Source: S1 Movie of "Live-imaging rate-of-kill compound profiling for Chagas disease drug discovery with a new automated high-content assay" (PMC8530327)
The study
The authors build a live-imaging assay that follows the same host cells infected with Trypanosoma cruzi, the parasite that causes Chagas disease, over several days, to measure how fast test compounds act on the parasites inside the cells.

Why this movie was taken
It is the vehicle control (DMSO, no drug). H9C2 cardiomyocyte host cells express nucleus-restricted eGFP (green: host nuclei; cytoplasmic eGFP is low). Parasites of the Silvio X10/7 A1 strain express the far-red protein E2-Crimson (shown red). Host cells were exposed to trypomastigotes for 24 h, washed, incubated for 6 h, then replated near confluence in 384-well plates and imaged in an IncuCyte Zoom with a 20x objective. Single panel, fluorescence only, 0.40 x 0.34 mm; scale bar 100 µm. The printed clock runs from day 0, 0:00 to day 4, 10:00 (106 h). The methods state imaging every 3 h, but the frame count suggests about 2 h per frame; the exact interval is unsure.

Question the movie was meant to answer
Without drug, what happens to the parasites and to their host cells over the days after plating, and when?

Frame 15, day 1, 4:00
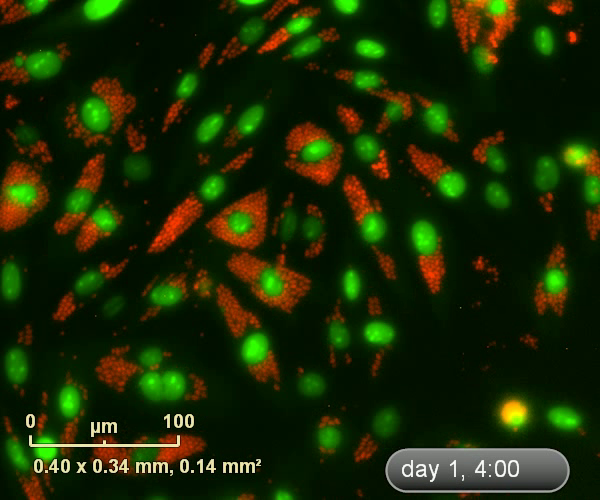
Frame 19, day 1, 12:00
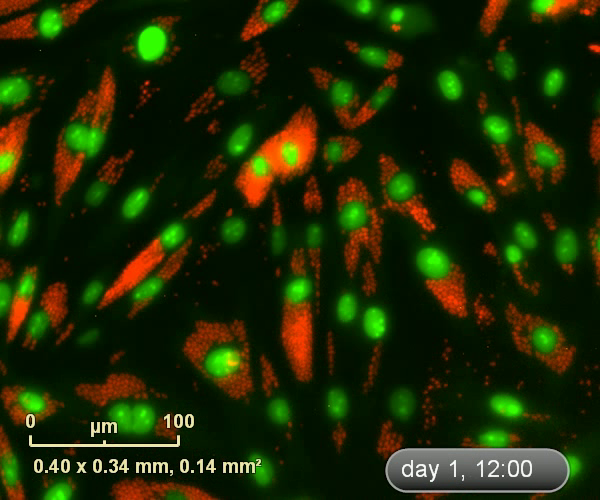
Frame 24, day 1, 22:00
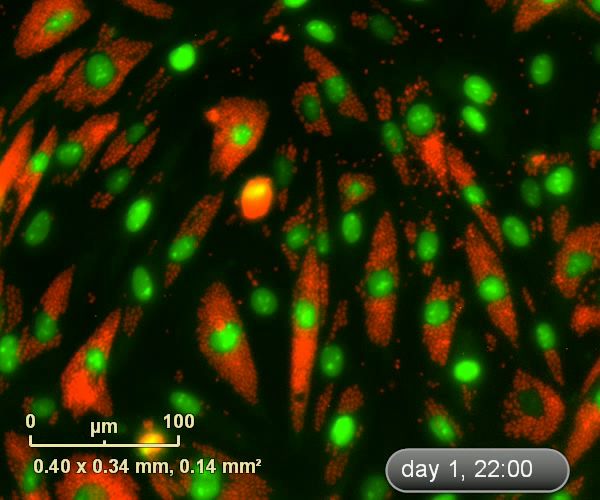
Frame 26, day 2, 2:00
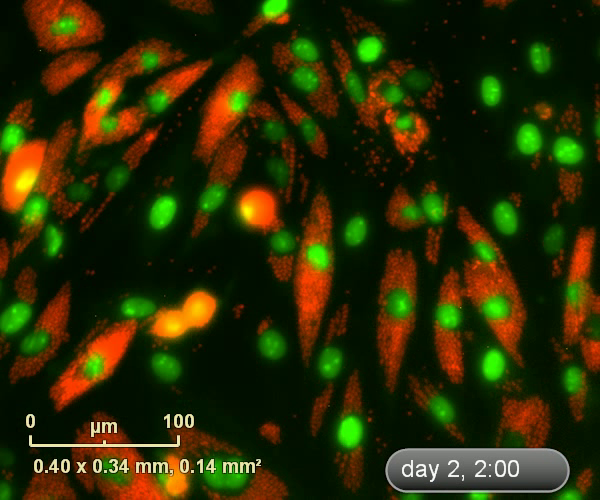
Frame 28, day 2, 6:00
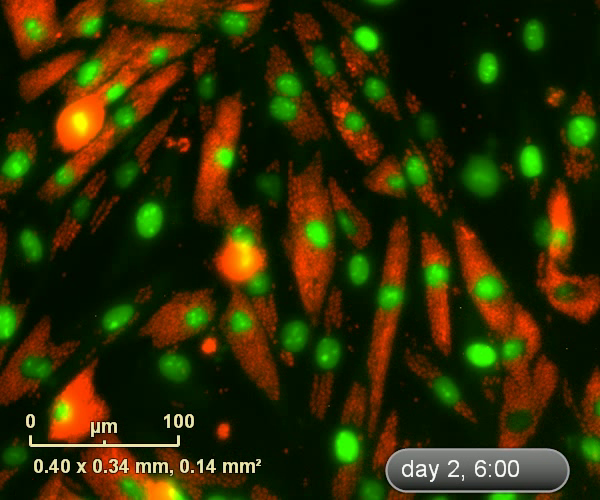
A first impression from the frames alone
Parasite-loaded hosts pull in and respread on a scale of hours, starting before they look full. An upper-centre host seems bright and compact, with eGFP overlapping E2-Crimson, at day 1, 0:00, then is spread with one nucleus at 2:00. Later, packed hosts round or shorten and recover, some more than once, while others disappear. So contraction looks like a reversible state that can end in loss, not a single death step. Altered calcium, actomyosin tension or adhesion in infected cells are plausible causes but are not measured here. Clean host cytoplasm is nearly invisible, so it is unknown whether the behaviour is specific to infection.

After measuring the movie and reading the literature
Infected host cells round up, sometimes to divide
Of five round-and-spread-again episodes examined in parasite-carrying host cells, two happened without division (only one is cleanly measured) and three look like the host cell dividing or failing to divide; whether infection causes any of it could not be tested.

What could not be tested comes first. The drug movies give no usable control: parasites are mostly cleared or sparse, and clean host cytoplasm is barely visible. So it is unknown whether infection causes any of the behaviour below, and no event rate could be measured: automated tracking mostly produced neighbours passing one another in the candidates checked.

The first reader said that packed hosts pull in and respread over hours, from before they look full, as a reversible state that may end in loss. Five compact-then-spread sequences were examined. In two of five the host does not divide. The clean one is the upper-centre host at day 1 0:00: it shrinks from 948 to 623 µm2 and returns to 995 µm2 two hours later, while summed parasite fluorescence stays nearly level (223k, 207k, 240k). Its packed neighbour is accounted for and it keeps a single nucleus, so an identity swap or a division is unlikely. A rougher outline that includes poorly separated neighbours does not show the shrinkage. Its parasite signal later rises to 352k, so it was not yet full; it compacted about a day and a half before the authors first see clear release. The host above the scale bar probably does the same around frame 28, but its outline touches neighbours and its signal is less well conserved.

The other three of five look like host mitosis. In two, nuclear eGFP disperses through a rounded cell and two nuclei, or a cluster of lobes, follow. In the third, a two-lobed body stands between one packed host and two: parasite signal 500k before and 198k + 308k after, nuclear eGFP 98k before and 46k + 41k after. Against this, sums do not match one frame later, one daughter is about 47 µm away, and the first event's parasite signal is not conserved. These remain inferences without a chromatin marker. Failed division in infected fibroblasts is already known (PMC2709661).

Lasting round hosts are different: none of three followed clearly respread, one for about 30 h. One re-elongated partly before rounding again, so a strictly one-way path is not shown.

A plate-wide jump between frames 33 and 34 makes shape comparison across it unsafe.

Brief compaction, mitosis-like rounding and lasting late rounding are therefore better kept apart than lumped as one reversible state. The source paper reports rising burden and rupture, and notes that division of infected cells can confound the assay, but not these shapes. A cytoplasmic and a chromatin marker, 15-minute frames and uninfected wells would settle the matter.

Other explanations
Identity swap for B: for, 2 h gaps and two adjacent packed hosts; against, both hosts accounted for, B's brighter nucleus retained, red sum conserved. 0.08.

Mitosis for B: for, brief rounding; against, compact bright nucleus in frame 13 and one nucleus before and after. 0.07.

Focus or display artefact for B: for, widefield thickness and plate-wide changes elsewhere; against, neighbours look unchanged in frame 13 and summed signal is nearly conserved. 0.03.

Identity mix-up rather than mitosis in M1-M3: for, crowding, fast movement, unmatched sums in M1 and in M2 at frame 28; against, diffuse eGFP in M1 and M3 and a two-lobed body in M2. About 0.25-0.3 each.

Infection-driven calcium, actomyosin or adhesion change, reversible: for, B and the scale-bar host are packed and B compacts twice; against, no infected-versus-clean comparison, and ordinary movement suffices. 0.15-0.2 as main cause of B.

Handling-induced retraction at frames 33-34: for, background jump in three movies; against, packed area does not fall, and it cannot explain earlier events. 0.3 for that step only.

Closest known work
Nearest opened: PMC2709661 (passages). T. cruzi-infected fibroblasts replicate nuclei but often fail cytokinesis, giving 2-4 nuclei in infected cells only, and it cites the group's finding that infected cells become less stiff. Same: infected hosts enter mitosis and can end multinucleate (like M3). Different: no round-and-respread sequence in the passages, and fibroblasts; here M1 and M2 probably complete division.

PMC8262949 (opened by passages): the host actin meshwork is lost late in the cycle and membrane rupture at egress is sudden. Same: late cytoskeletal change before loss. Different: no reversible contraction in the passages returned.

PMC6697411 (abstract only): infected cardiomyocytes lower mechanosensitive proteins; no live shape data in the abstract.

Left as new: one clean, and one probable, brief compaction and respreading of a packed single-nucleus host, with no evidence that infection causes it.

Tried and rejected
Automated nucleus tracking with a compaction score gave 21 candidate events in 825 interior track-frames. Only a few were looked at again: the one at (526-537,30-44), frames 29-31, is a round body passing a clean nucleus, and the one near (550,235), frame 27, is a neighbouring packed host moving beside a dim nucleus. The one at (338,125), frame 13, is next to B and picks up B's signal. The rest were not checked one by one, so no rate is claimed. Automated linking of round bodies joined different objects, so durations are by eye. Synchronous retraction at frame 34 was not supported. Comparison with uninfected hosts was abandoned because cytoplasm was too faint. Following B past frame 19 was rejected: A and B touch.

